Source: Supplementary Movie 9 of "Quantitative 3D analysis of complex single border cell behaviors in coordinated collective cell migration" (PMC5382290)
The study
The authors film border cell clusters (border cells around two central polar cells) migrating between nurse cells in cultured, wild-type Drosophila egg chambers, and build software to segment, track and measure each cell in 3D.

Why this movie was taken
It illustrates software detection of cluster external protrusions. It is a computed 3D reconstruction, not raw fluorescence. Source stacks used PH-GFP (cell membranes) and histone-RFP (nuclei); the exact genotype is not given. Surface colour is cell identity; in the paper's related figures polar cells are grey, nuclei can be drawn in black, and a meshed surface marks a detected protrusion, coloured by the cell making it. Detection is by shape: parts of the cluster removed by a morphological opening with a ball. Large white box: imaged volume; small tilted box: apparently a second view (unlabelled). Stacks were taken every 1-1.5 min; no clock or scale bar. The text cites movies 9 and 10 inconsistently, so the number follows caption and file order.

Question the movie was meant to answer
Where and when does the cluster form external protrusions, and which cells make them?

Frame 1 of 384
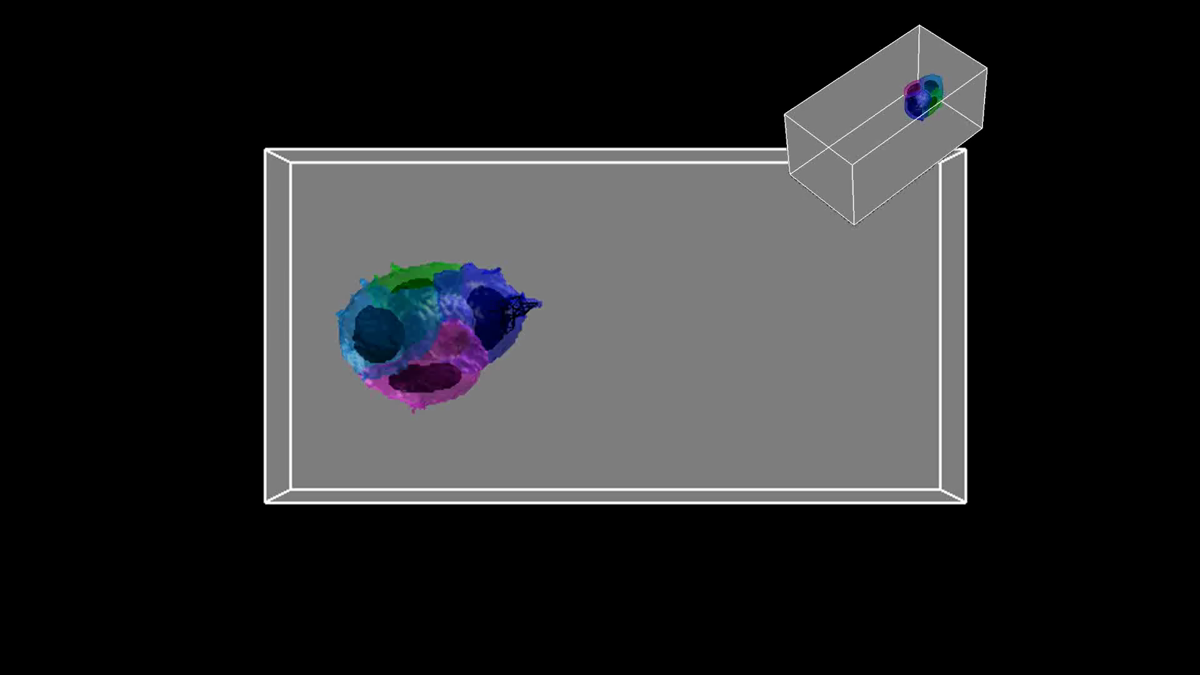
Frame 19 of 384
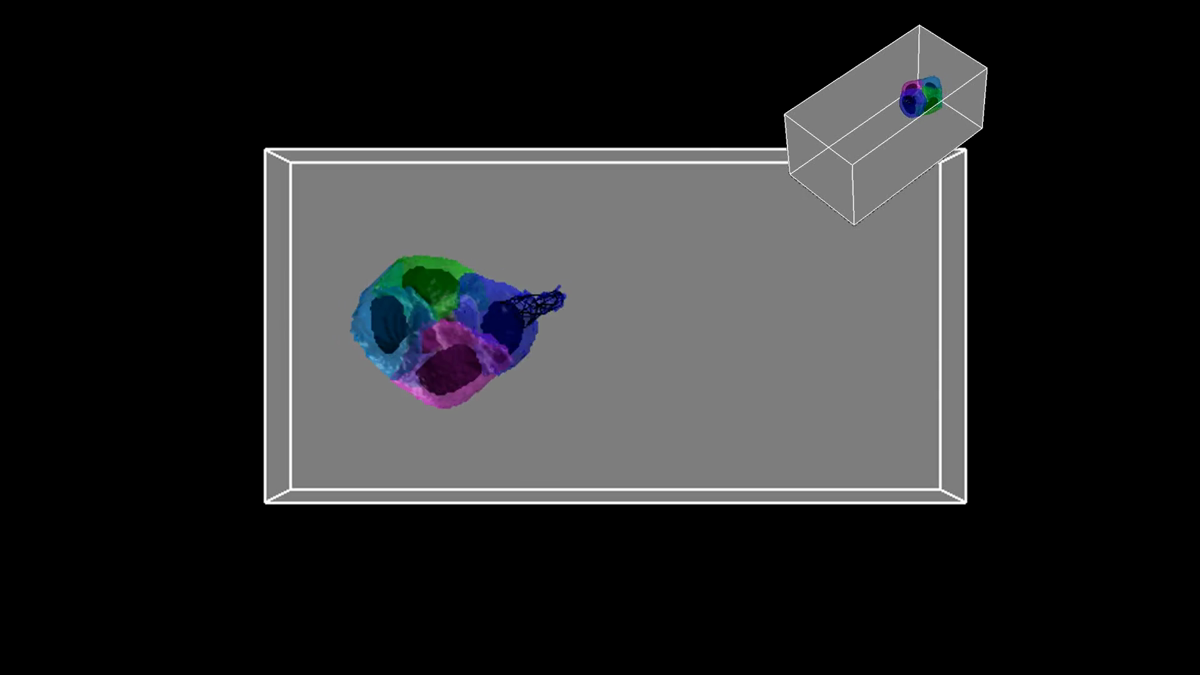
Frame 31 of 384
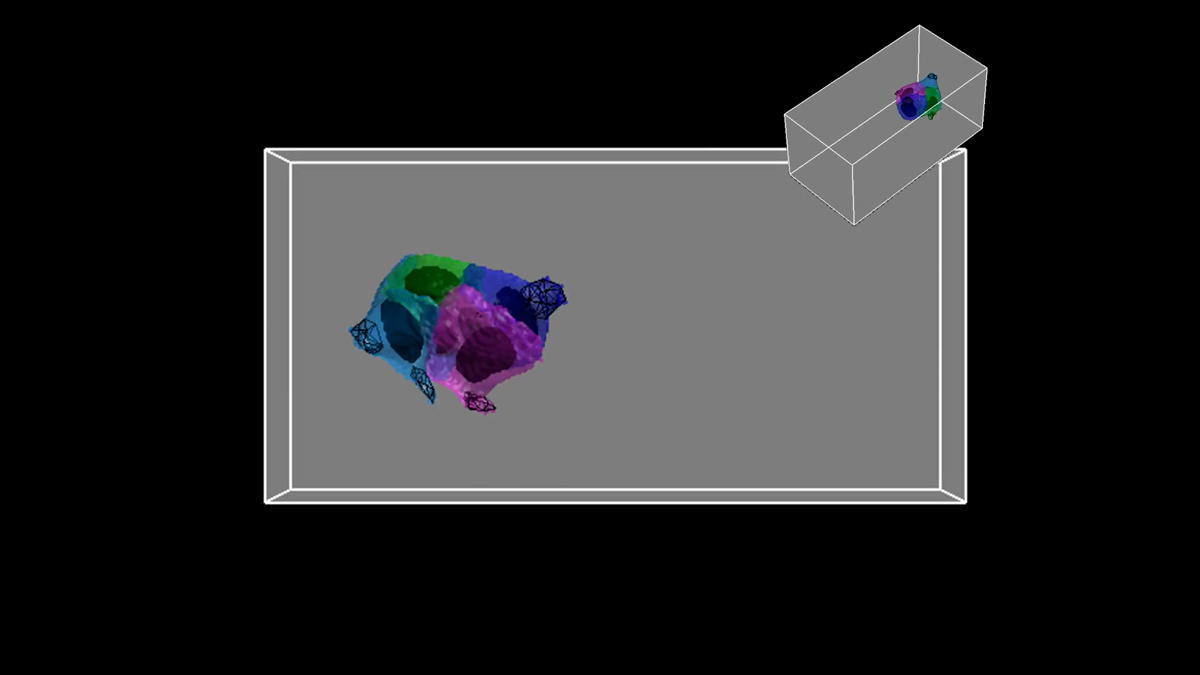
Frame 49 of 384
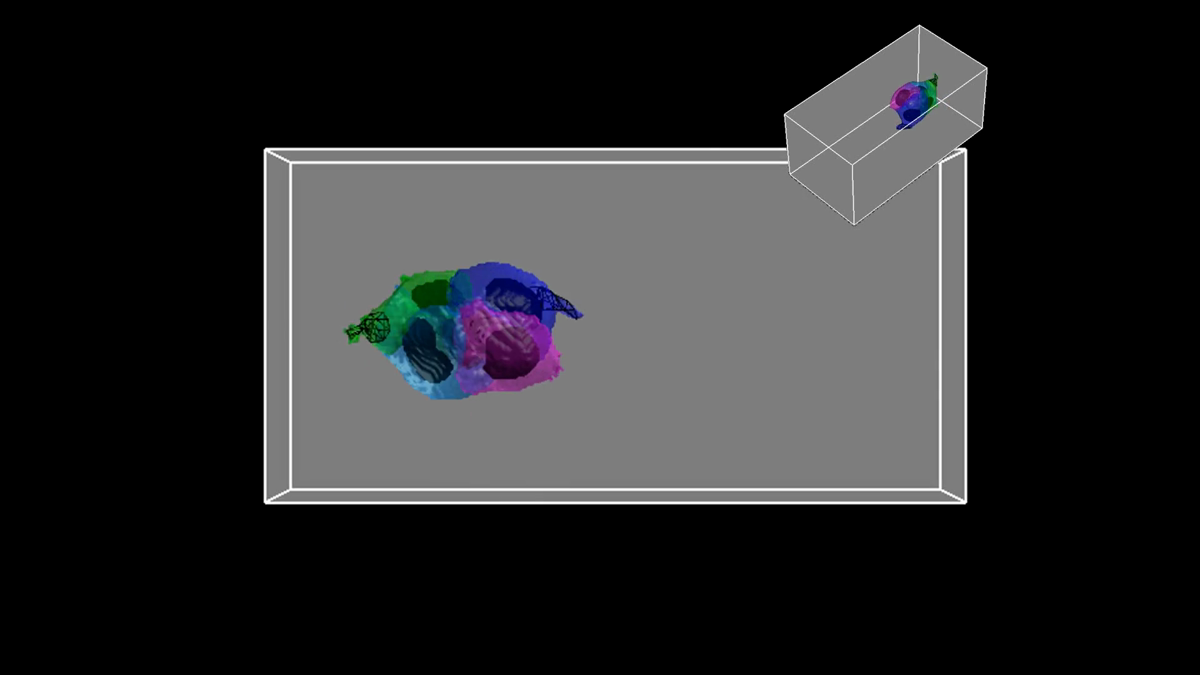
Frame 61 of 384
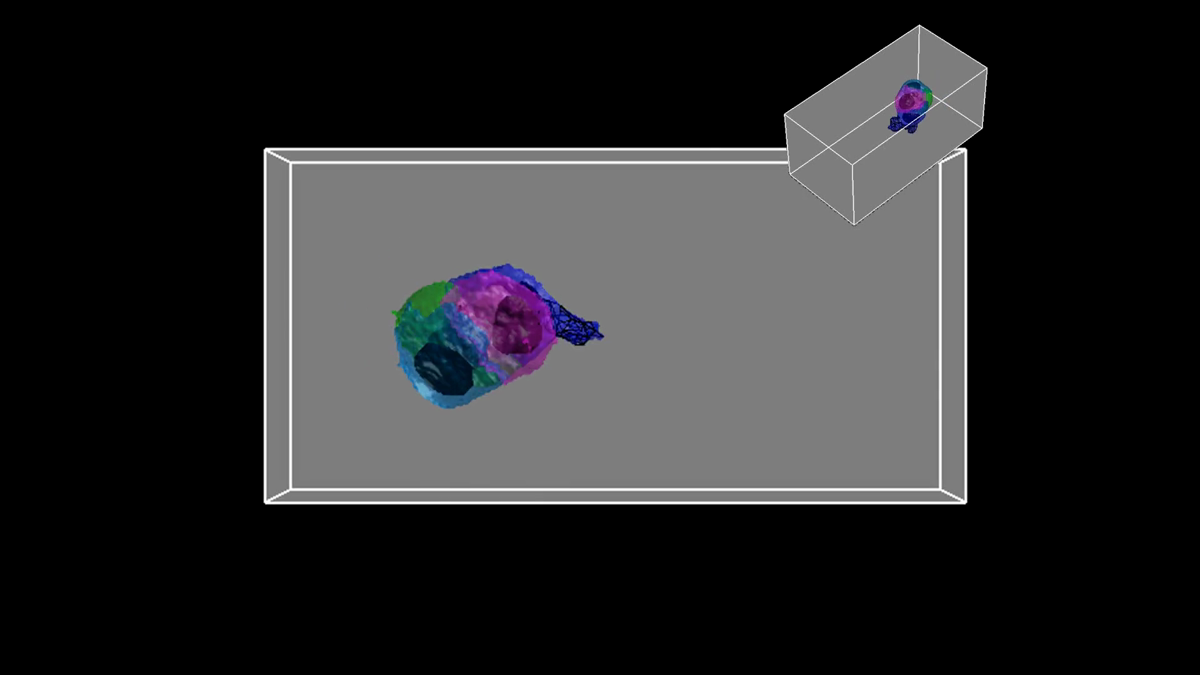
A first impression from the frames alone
The cells keep their circular order while the cluster slowly turns about an axis across the migration path. At frame 1 the order around the group is original leader (front), first flanking cell (one side), rear cell (back), other flanking cell (opposite side). By 158-277 the first flanking cell is at the front, the original rear cell is on that cell's former side, the other flanking cell is at the back, and the original leader is on the opposite side: about a quarter turn. By 379 the turn is somewhat further, with the same neighbours in the same circular order. The notes favoured neighbour exchange and described a near reversal of rank, but a slow turn of the whole group explains the front-back reversal more simply. Much of it occurs while the cluster is advancing, so running and rotating may overlap rather than exclude each other. Uneven nuclear paths show that the turn is not perfectly rigid.

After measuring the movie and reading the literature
Whole-cluster turning moves the leader off the front
In this one group of four fly border cells, the whole cluster turns by roughly 120 degrees while travelling, so the cell that began at the rear ends up at the front with its place in the ring kept, a behaviour already known for these clusters.

A border cell cluster is a handful of motile cells around two polar cells, and the cell in front often changes. Either cells trade places, or the whole group turns. The first reader argued for a turn with the ring of neighbours kept.

Some needed tests could not be run. The movie is a rendering, so contact areas, polar cell nuclei and tracking identity against the raw stacks are out of reach. What could be done was to use its two views as a stereo pair. The drawn box corners calibrate both to under half a pixel, and the four border cell nuclei were placed in 3D at ten times, alongside a noisier automated trace of all 48 stacks.

The shortest ring through the four nuclei is the same at 10 of 10 times. A stricter test, all ring sides shorter than both diagonals, passes at only 4 of 10, so local contact changes are not excluded. A single rotation, about 120 degrees by the end [110-132 under assumed marking noise], reduces the mismatch from 13.1 to 3.4 um, but the residual is nearly half the cluster radius: the group deforms. The axis lies mainly across the path at the end, with a roll component mid-movie. The original rear cell finishes in front. The core observation holds for this one cluster, with these limits.

The claim that running and rotating overlap is not settled. The largest stretch of advance, frames 97-259 (17 of 38 um), shows no net turn, and frames 325-379 turn almost in place. Yet turning at 25-97 and 259-277 goes with advance, interval 61-97 counts as running by the coarse measures although the angle rises 23 degrees, and the automated trace wavers by about 25 degrees inside the straight stretch. Cause and force were not tested.

Whole-cluster reorientation was seen by eye in 2 of 5 other movies; running Movie 1b keeps its order.

None of this is a new kind of behaviour. The source paper says leader-to-rear changes can occur by whole-cluster rotation, shows clusters without neighbour exchange and describes a continuum between modes (Figs 3-4). I did not open Figs 1 and 6. PMC4395426 says clusters rotate while moving as cells take turns to lead, with about 90 degrees in 3 h. What is left is one cluster's angle history, which the authors could check by plotting cumulative rotation against advance in their 42 segmented movies. I rate it low.

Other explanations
Local neighbour exchange on top of the turn (about 18%): supported by large residuals and by the 6 of 10 times when a ring side is longer than a diagonal (frame 379: green-blue 15.8 um against 14.2 and 14.3; frame 97: 17.2 against 15.2). Against: same shortest ring at 10 of 10. With four cells nearly all pairs may touch, so contact changes without reordering are possible.
Rigid rotation alone: rejected as a complete description; residual about 45% of radius of gyration. Handedness of the four nuclei drifts from -0.7 to about +1.2 with overlapping error bars, so shape inversion is not shown.
Tracking identity swap (about 5%): no jump in sampled frames, not tested between raw stacks. Relabelled fits often matched as well or better (rank 2-4, once 18), so the rigid fit by itself gives no evidence against a swap.
Camera or sample rotation (about 2%): the box is fixed and nuclei move unevenly.

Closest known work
Nearest: PMC4395426 (opened at passages): says border cell clusters rotate or rock while moving with different cells taking turns to lead, reports about 90 degrees rotation over 3 h in its Fig. 1C, and models it. Same behaviour; it gives polar-cell or whole-cluster rotation rather than four tracked border cells. 
PMC5382290 (source, opened): same rotation mode, same explanation of a leader moving to the rear, no-exchange clusters; does not give this cluster's angle in the parts read.
PMC8129793 (opened at passages): tumbling scored as percent of frames, raised early in nonstop mutants; no angle or neighbour order.
PMC9556596 (opened): no match for rotation or tumbling.
Left as new: only the angle history and ring order of this one cluster.

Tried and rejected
Automated segmentation was noisy: hidden nuclei and meshed protrusions taken for nuclei (cyan inset frame 31, blue frame 127), inset consistency error about 3 px with 33 of 170 points off by more than 5 px. Its chirality flips (-1.6 to +2.6) were dropped because hand marks with error bars do not establish them. The label-permutation test was uninformative for four near-symmetric points. Alignment and rotation measures between key frames are coarse versions of the paper's per-stack ones. Hand marks are one observer's, many hidden nuclei were estimated, and the noise sizes were assumed. The first draft stated the burst pattern too firmly and has been narrowed. Time is 47 intervals of 1-1.5 min; um are inferred from 0.33 um voxels and 296 x 150 sampling.

